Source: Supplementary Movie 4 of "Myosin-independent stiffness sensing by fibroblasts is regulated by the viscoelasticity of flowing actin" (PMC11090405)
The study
The authors plate NIH 3T3 fibroblasts on fibronectin-coated silicone gels of different stiffness, inhibit myosin-II and actin nucleators or actin polymerization with drugs, and measure traction force and F-actin flow.

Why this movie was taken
It is one of a series of actin-flow movies, one per drug condition. Here cells were given SMIFH2 (20 µM, formin inhibitor) plus blebbistatin (20 µM, myosin-II inhibitor). Five panels, left to right, show one cell each on gels of 0.6, 1.3, 2.6, 6 and 12.7 kPa. Grey is SNAP-tagged actin sparsely labelled with SiR-647, imaged by spinning-disk confocal about 1 h after plating. Coloured overlay marks are computed flow vectors; colour gives speed, blue 0 to dark red 0.75 µm/min. For this drug condition flow was measured by particle image velocimetry, because few single speckles could be detected. Frames are 6 s apart for 3 min. The scale bar length is not stated for the movie (10 µm in the related figures).

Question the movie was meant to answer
With formin and myosin-II both inhibited, how fast does F-actin flow, where in the cell, and does this differ with gel stiffness?

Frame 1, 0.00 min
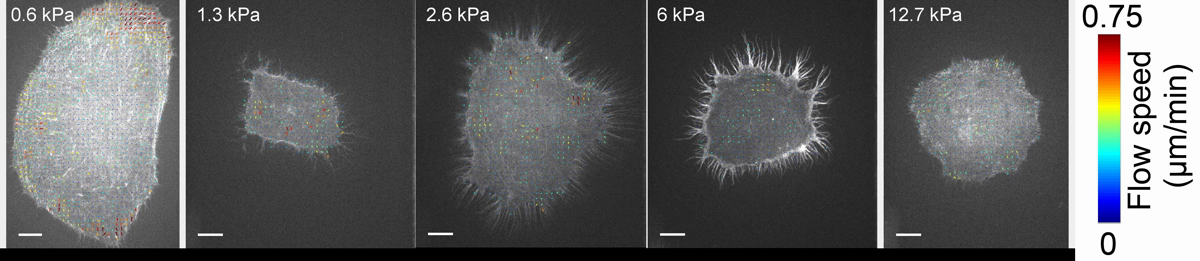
These are fibroblasts about an hour into spreading on fibronectin, where integrin adhesions couple the actin network to the gel. Normally, Arp2/3-nucleated branched actin grows against the edge membrane and is pushed back inward, formins elongate unbranched filaments, and myosin-II pulls the network rearward. Adhesions resist that flow and pass force to the gel, a clutch that lets cells sense stiffness. With formins and myosin-II both inhibited, the remaining flow should come mainly from polymerization at the edge, probably Arp2/3-driven. The experiment asks how fast that flow is, and whether stiffness alters it.

All five cells have spread, and none shows prominent thick stress fibres, as expected with little contractility. On 0.6 kPa the cell is the largest, with a fine actin meshwork, short bundles and one straight actin-rich edge. Its interior flow is mostly slow, with faster patches near the margins, although isolated fast vectors may be velocimetry noise. The 2.6 and 6 kPa cells bristle with thin radial actin processes, and on 6 kPa F-actin is concentrated in the rim and spikes. These could be filopodia built without formins or retraction fibres; one frame cannot say. The 12.7 kPa cell is compact and rounder, with a mostly smooth edge. With one cell per gel, spread area shows no steady trend with stiffness.

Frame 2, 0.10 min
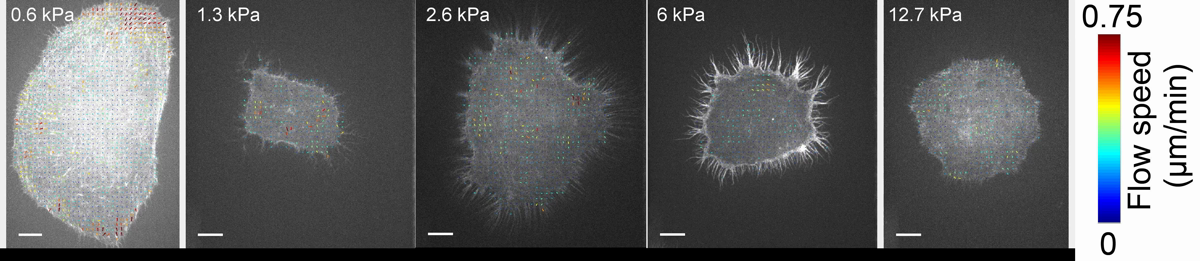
The actin networks hold their arrangement in all five cells over these 6 s, as expected for slow flow. Even at the top of the scale, 0.75 µm/min, F-actin would move only about 75 nm, too little to follow by eye here. On 0.6 kPa, the oblique actin bundle and the straight actin-rich edge stay in place, and no cell margin clearly advances or retracts. The spikes on 2.6 and 6 kPa also persist, which does not yet separate filopodia from retraction fibres.

On 0.6 kPa, cell and background brighten by about the same amount without new bundles appearing, so this is a display or exposure change rather than a burst of polymerization. The flow vectors look the same in both frames, so they probably summarize a longer interval. The persistence of fast patches near this cell's margin is therefore not independent evidence that flow there is sustained.

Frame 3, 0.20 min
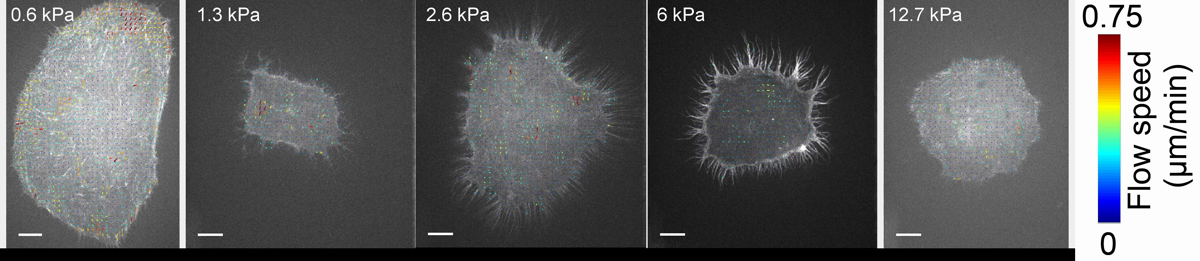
The actin networks keep their arrangement in all five cells, and no margin clearly advances or retracts, so any flow remains slow. In the 0.6 kPa cell, the interior dims back together with the background while the same oblique bundle and actin-rich edge persist, so the earlier brightening was not polymerization followed by disassembly.

The flow vectors change this time, but only in part, as expected if each map averages several frames and neighbouring maps share data. On 0.6 kPa the fast vectors still line the margin: the upper end, the left margin and the lower tip, while the straight edge and most of the interior stay slow. Flow confined to the meshwork margin is what residual, probably Arp2/3-dependent assembly would give, so it is probably real, although the sharing of frames limits what 6 s of persistence shows. Lone fast vectors in the interior have no visible matching displacement and are probably errors. The four stiffer gels show only scattered fast vectors, too sparse to support a stiffness trend.

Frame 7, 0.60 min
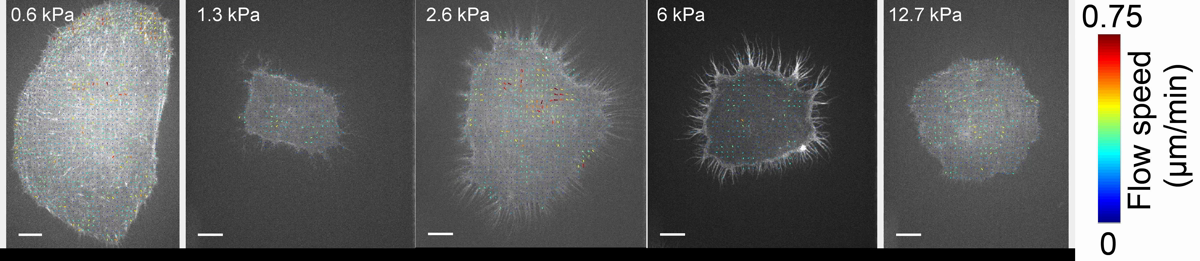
The 0.6 kPa cell's peripheral actin meshwork creeps inward during these 24 s, fastest at the upper end (about 0.45 µm/min, taking the scale bar as 10 µm), at 0.2 to 0.3 µm/min along the left margin and lower tip, and hardly at all beside the straight actin-rich edge. That places flow where branched meshwork meets the membrane, as residual, probably Arp2/3-driven assembly pushing back would do, although residual contraction is not excluded. The fast vectors at the upper end, left margin and lower tip persist early and then fade by 0.60 min, so this flow is weakening. The upper-end cluster is therefore mostly real movement.

The actin networks on the other four gels remain nearly stationary. The spikes on 2.6 and 6 kPa keep their arrangement without obvious growth. Filopodia in other cells often extend by micrometres per minute, so these are more likely stalled protrusions or retraction fibres, though the interval is short. Fast patches inside the 1.3 and 2.6 kPa cells come and go or shift without visible actin movement, so they are probably velocimetry error. One cell per gel cannot make this a stiffness effect.

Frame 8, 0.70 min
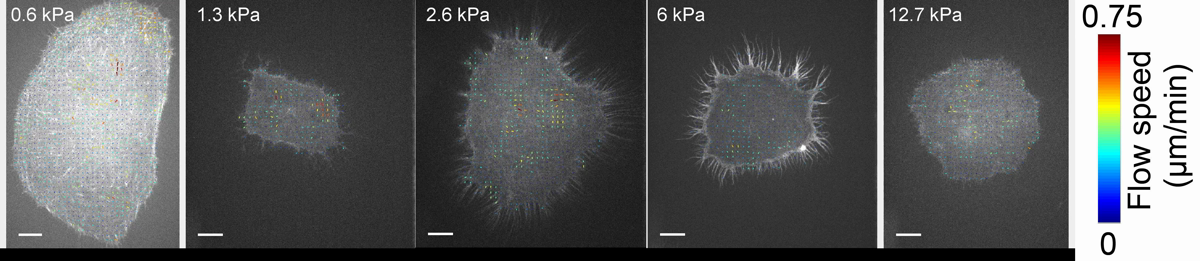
The actin networks in all five cells stay in place over these 6 s, so any real flow remains too slow to see as displacement. The clearest change is in the 2.6 kPa cell's velocity map. One interior cluster persists but slows, its neighbour largely fades, and another appears several micrometres away. Actin moving at 0.75 µm/min could not carry a patch that far in 6 s, and the vectors share no common inward direction. With myosin-II inhibited there is also little reason for bursts of contraction here, so matching error in a low-contrast meshwork is the likelier source.

The few faster vectors at this cell's lower right margin also thin out, while its radial spikes keep their positions, with no clear growth or retraction. The cell and its surroundings dim together, which argues against F-actin loss. On 0.6 kPa the upper-end cluster weakens further as the early flow at that margin subsides, and the fast interior vectors relocate, as errors would. The 6 and 12.7 kPa cells stay mostly slow.

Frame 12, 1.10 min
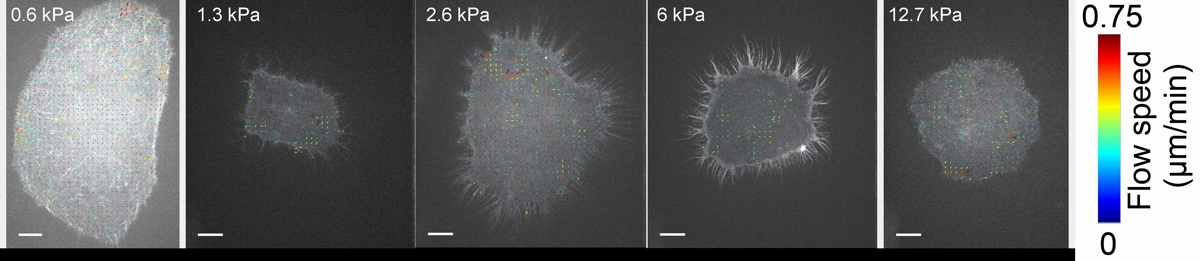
The F-actin networks hold their arrangement in all five cells over 24 s, as expected when little myosin pull remains and edge assembly is slow. On 6 kPa, the bright actin focus in the rim and the spike bases stay in register, and no spike clearly grows or shortens. The rim is therefore neither visibly flowing inward nor advancing, which favours stalled protrusions or retraction fibres over actively growing filopodia. Adhesions may also be holding the network, but they are not labelled.

On 0.6 kPa, a fast cluster occupies the upper interior until about 1.00 min and then disperses, without steady carriage of the fibres beside it. Fast vectors return along the left margin, but the meshwork there now moves inward by less than about 0.1 µm/min, so the early flow at that margin has nearly stopped. At the lower tip and lower right margin it still creeps inward at 0.2 to 0.3 µm/min. On 2.6 kPa the central clusters fade as a patch strengthens near the upper margin, and on 12.7 kPa patches appear near the lower and right margins. Fast patches occur on both soft and stiff gels, giving no stiffness trend.

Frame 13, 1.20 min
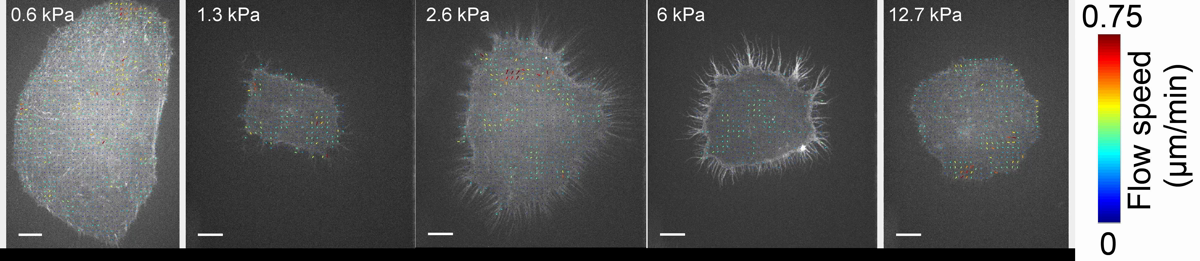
The F-actin networks again stay in place in all five cells, as expected when edge assembly is slow and myosin-II adds little pull. On 0.6 kPa, the oblique bundle, the curved fibres near the left margin and the straight actin-rich edge persist while the cell and its surroundings dim together, so this is an imaging change rather than filament loss. New fast vectors appear in this cell's upper interior, pointing in mixed directions while nearby fibres stay put. They are probably matching errors, to which the brightness jump may have contributed.

On 12.7 kPa, the patch inside the lower margin persists and broadens, and vectors remain along the right margin. Local flow from residual, probably Arp2/3-driven assembly could explain this, but the edge does not visibly move and successive estimates may share frames. The 2.6 kPa upper patch persists but thins. Spikes on 2.6 and 6 kPa do not clearly grow or retract, and no stiffness trend emerges.

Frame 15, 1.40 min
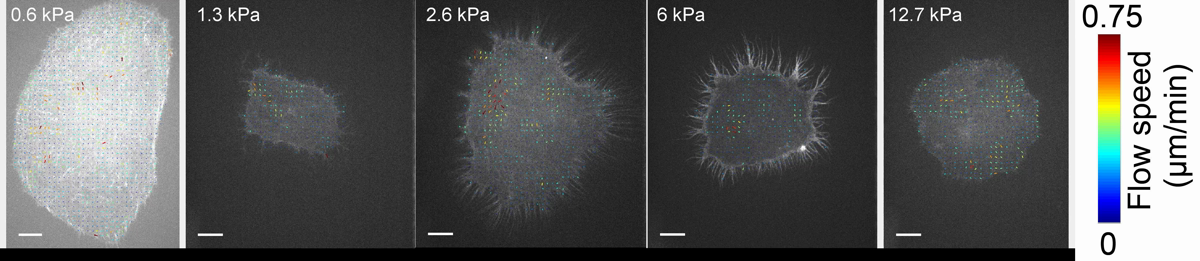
The F-actin networks stay in place in all five cells over these 12 s, still consistent with weak edge assembly and little myosin pull. On 0.6 kPa the oblique bundle and the actin-rich edge hold position, while cell and background brighten together, an imaging change rather than polymerization. One fast vector persists in this cell's interior amid much slower neighbours. A connected actin network should not move so abruptly at a single point, so persistence alone does not establish flow.

The 2.6 kPa upper patch breaks up and a stronger one forms farther down the left interior, too far for actin to have carried it. On 12.7 kPa the lower-margin patch I read as possible edge flow mostly fades while the upper interior speeds up, weakening that reading. The 6 kPa cell gains a small interior cluster lasting two frames, but its rim and spikes stay still. Brief fast patches thus occur across soft and stiff gels, probably mostly velocimetry error, with no stiffness trend.

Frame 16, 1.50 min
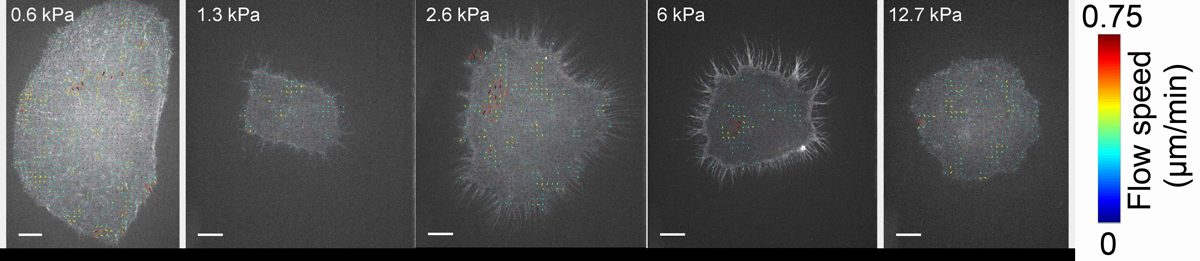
The F-actin networks stay put in all five cells over these 6 s, so weak edge assembly without myosin pull still moves them too little to see. On 0.6 kPa, the oblique bundle and the actin-rich edge keep their positions while cell and background dim together. The lone interior fast vector I noted at 1.40 min is gone, as are the fast clusters nearer the left side, which supports matching error. Faster vectors now appear at the lower tip and lower right margin, where edge-driven flow could occur. They coincide with the brightness change, however, and the margin there does not visibly move.

On 2.6 kPa the left interior patch persists and a few fast vectors appear at the nearby upper margin. The small 6 kPa interior cluster also lasts and somewhat strengthens, so slow local rearrangement is possible, though successive estimates may share frames. That cell's rim and spikes stay still. On 12.7 kPa the lower right patch thins. No stiffness trend emerges.

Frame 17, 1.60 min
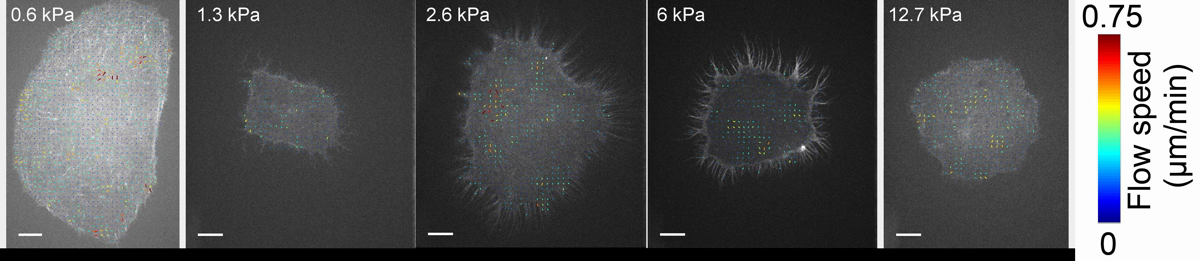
The actin networks again keep their arrangement in all five cells, so whatever assembly remains without formins and myosin-II still displaces filaments too little to see in 6 s. On 0.6 kPa, the bundle and actin-rich edge hold position while cell and background brighten together, an imaging change. The fast vectors at this cell's lower tip and lower right margin persist, but neighbouring maps share frames, so 6 s of persistence through the reversal adds little. The tip is the better supported site: over about the last half minute its meshwork has crept inward at roughly 0.3 µm/min, slower than the fastest vectors drawn there but clearly above the 6 kPa rim, where almost nothing moves. At the lower right the vectors lie roughly across the margin, as edge-driven flow would, so that site also remains a plausible flow candidate.

The 6 kPa cluster I thought might be slow rearrangement loses its fastest vectors while rim and spikes stay still, weakening that idea. The 2.6 kPa left patch thins, and interior vectors on 1.3 kPa mostly vanish. No stiffness trend emerges.

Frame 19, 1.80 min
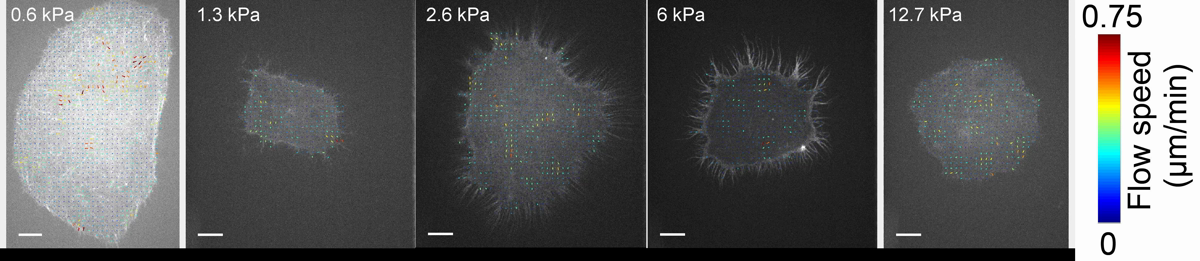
Weak edge assembly without formins or myosin-II still produces no visible rearrangement in these cells. Over 12 s the bundles, rims and spikes keep their arrangement, and no margin clearly moves. On 0.6 kPa, cell and background brighten together as fast vectors spread in a broken, mixed-direction band across the upper interior. Without myosin pull, a connected network is unlikely to move this way, so the band is probably matching error from the intensity jump. The lower right site I called a plausible flow candidate lasts 6 s, then disappears with the same jump, weakening that case. A group nearer the upper right margin persists with similar orientation, so local flow there remains possible.

On 12.7 kPa, fast vectors return inside the lower margin and then slow, keeping weak, possibly Arp2/3-driven edge flow open. The 2.6 kPa left patch and most of the 6 kPa cluster vanish, while 1.3 kPa gains fast vectors at its lower right corner. No stiffness trend emerges.

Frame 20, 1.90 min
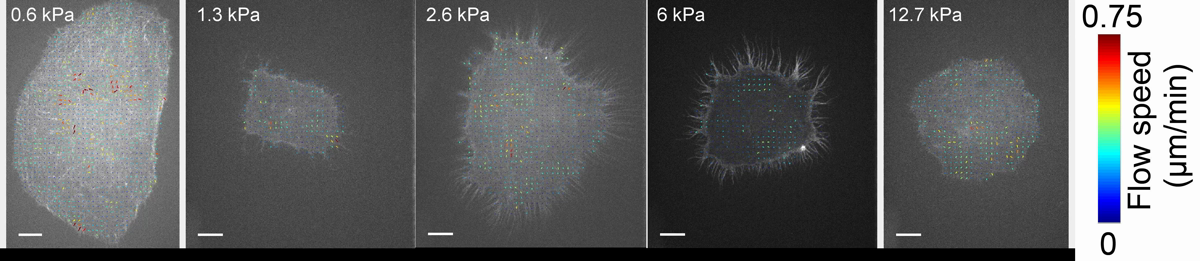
The F-actin networks keep their arrangement in all five cells over these 6 s, so any assembly that continues without formins or myosin-II still moves filaments too little to see. On 0.6 kPa, the fast group near the upper right margin disappears as cell and background dim together, so fast flow there now looks unlikely, although the meshwork at that corner has been creeping inward at about 0.2 µm/min. New fast clusters in the upper interior point in mixed directions, and nearby fibres do not follow. One cluster left of centre keeps its place and rough orientation through the dimming, but a small patch moving alone in a connected meshwork is hard to explain without contraction.

On 12.7 kPa, faster vectors spread inside the lower margin again, where the meshwork has also crept slightly inward, so weak, perhaps Arp2/3-driven edge flow is plausible. On 1.3 kPa the lower right corner group persists, but the meshwork there shows no net inward movement. The 2.6 kPa left interior patch returns and slower vectors gather in the upper 6 kPa interior, while its rim and spikes stay still. No stiffness trend emerges.

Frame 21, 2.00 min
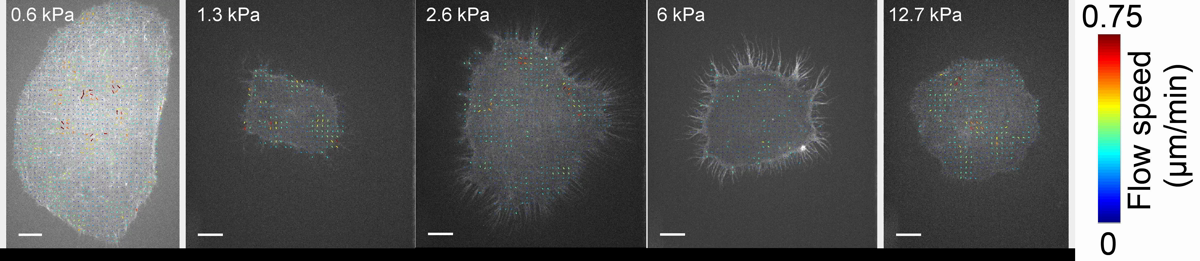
Whatever actin assembly survives without formins or myosin-II still causes no visible rearrangement in these cells over 6 s. The 6 kPa cell shows this best. The bright actin focus in its rim, the spike bases and a small actin spot in its interior all keep their positions while cell and background brighten together, so this is an imaging change rather than polymerization. The interior spot gives a fixed landmark away from the rim, but flow at 0.75 µm/min would shift it only about 75 nm, so slow flow is not excluded. The slower vectors in that cell's upper interior mostly vanish, suggesting they were not steady flow.

On 12.7 kPa, the lower-margin patch thins again, leaving edge-driven flow there unproven. On 1.3 kPa, a few fast vectors remain at the lower right corner while a broader, slower group gathers just inside it, without visible movement of that edge. The 2.6 kPa left interior patch disperses, while on 0.6 kPa mixed-direction clusters shift within the interior. No stiffness trend emerges.

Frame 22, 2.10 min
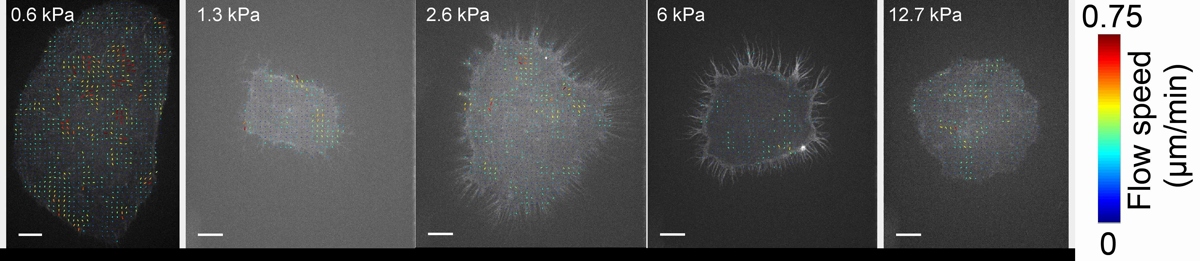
Weak assembly without formins or myosin-II still causes no visible rearrangement in 6 s. On 0.6 kPa, the straight actin-rich edge stays put while cell and background dim sharply together, so this is a display or exposure change, not depolymerization; the fine meshwork keeps its pattern. Faster vectors spread through the upper interior in mixed directions. A real speed-up should carry the connected meshwork coherently, so most are probably velocimetry error, which the abrupt brightness change may have worsened.

Two fast clusters, left and right of centre, persist through the dimming, and the right one keeps its orientation along the cell's long axis. Local rearrangement is possible there, but successive estimates may share frames, and isolated interior patches are not what edge-driven flow predicts.

On 1.3 kPa, the fast corner vectors and the left interior vectors mostly vanish while a slower group remains near the right side. The 2.6 kPa cell gains vectors in its right interior, but its spikes, like those on 6 kPa, do not clearly grow or retract. On 12.7 kPa the lower patch stays weak. No stiffness trend emerges.

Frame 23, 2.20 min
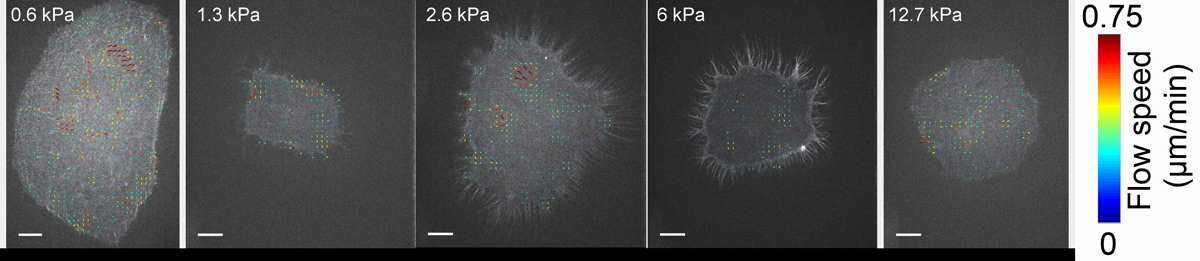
Actin assembly surviving without formins or myosin-II again leaves all five networks in place over 6 s. On 0.6 kPa, the curved fibres left of centre and the straight actin-rich edge are in register as cell and background brighten together, so the dim frame did not reflect disassembly.

The fast vectors in this cell's upper right interior now form a larger, mostly aligned patch running across the cell, so "mixed directions" no longer describes that site. Coherent local movement is possible, but slow neighbours abut it and the patch grew with the brightness jump, so matching error remains likelier. Of the two clusters that persisted at 2.10 min, the left one lasts and the right one slows markedly, weakening its case as rearrangement.

On 2.6 kPa, the right interior vectors largely vanish while fast patches appear in the upper and left interior; the spikes stay put. On 1.3 kPa, the right-side group persists and faster ones appear near the upper left and upper right margins, possibly edge-driven flow. No stiffness trend emerges.

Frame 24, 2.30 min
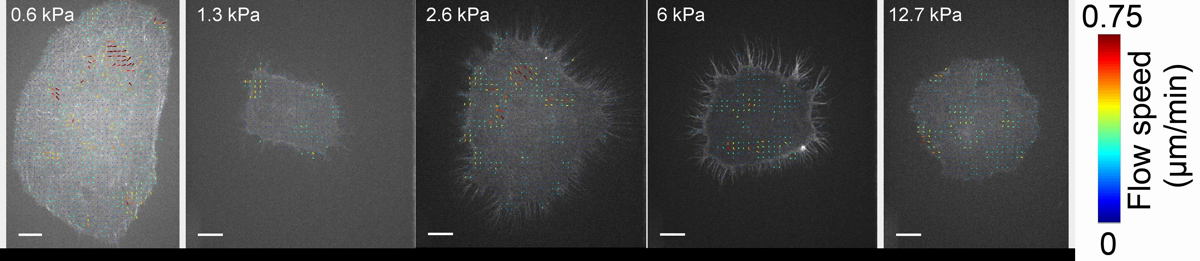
Residual actin assembly without formins or myosin-II still leaves all five networks in place over 6 s. On 0.6 kPa, a bright actin spot near the lower right margin and the short actin-rich edge beside it stay fixed while cell and background brighten together, an imaging change. Just inside that margin a fast cluster persists and partly speeds up, while vectors nearer the edge slow. Weak edge-driven flow remains possible there, but its vectors do not all point the same way.

Fast vectors otherwise thin in this cell's lower half, so brightening does not always multiply them, as I had implied. The aligned upper right patch persists but narrows, leaving local movement open.

On 6 kPa, vectors gather in the upper interior and inside the lower rim while rim and spikes stay still. On 1.3 kPa, the right-side group mostly vanishes and the upper left one slows, weakening both as flow candidates. The 2.6 kPa left interior patch persists. No stiffness trend emerges.

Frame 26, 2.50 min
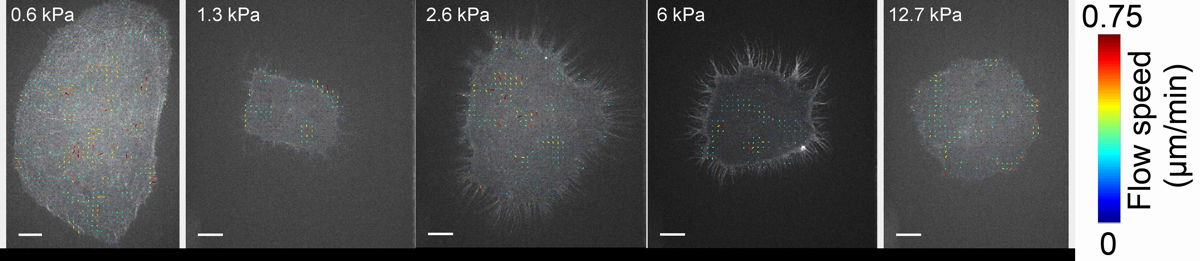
Residual actin assembly without formins or myosin-II still leaves all five networks in place over 12 s. On 0.6 kPa, the bright actin spot near the lower right margin and the short actin-rich edge beside it do not shift. The aligned upper right patch I kept as possible local movement breaks up within 6 s, before the cell and background dim together, so it was probably matching error. The cluster inside the lower right margin lasts 6 s longer, then disappears, weakening that flow candidate too.

Farther up that margin, a few vectors appear and then speed up, lying roughly across the edge as weak, perhaps Arp2/3-driven flow would. The 12.7 kPa cell does the same at its right margin. Neither edge visibly moves, and windows straddling an edge can mismatch.

On 1.3 kPa, the upper left group vanishes as others appear at the upper right margin. The 6 kPa vectors mostly slow while its rim and spikes stay still. No stiffness trend emerges.

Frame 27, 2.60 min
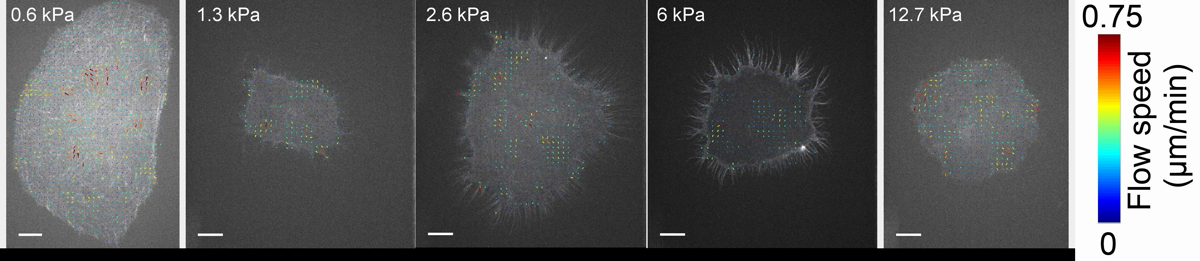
Residual actin assembly without formins or myosin-II still leaves all five networks in place over 6 s. On 0.6 kPa, the straight actin-rich edge and the short bright stretches of lower margin hold position while cell and background brighten together, an imaging change rather than polymerization. The fast vectors lying across this cell's lower right margin slow, but moderately fast ones now extend several positions inward with similar orientations. Weak, perhaps Arp2/3-driven edge flow remains possible there, although the margin does not visibly move.

The cluster left of centre persists with roughly the same orientation, yet its neighbours stay slow, which a connected meshwork without contraction would hardly allow. New fast vectors in the upper interior coincide with the brightening and are probably matching error.

On 12.7 kPa, a small fast group stays at the right margin while others appear at the upper left margin and in the lower right interior, so that flow candidate persists but is not unique. The 2.6 kPa left interior patch thins, while the spikes there and on 6 kPa stay put. No stiffness trend emerges.

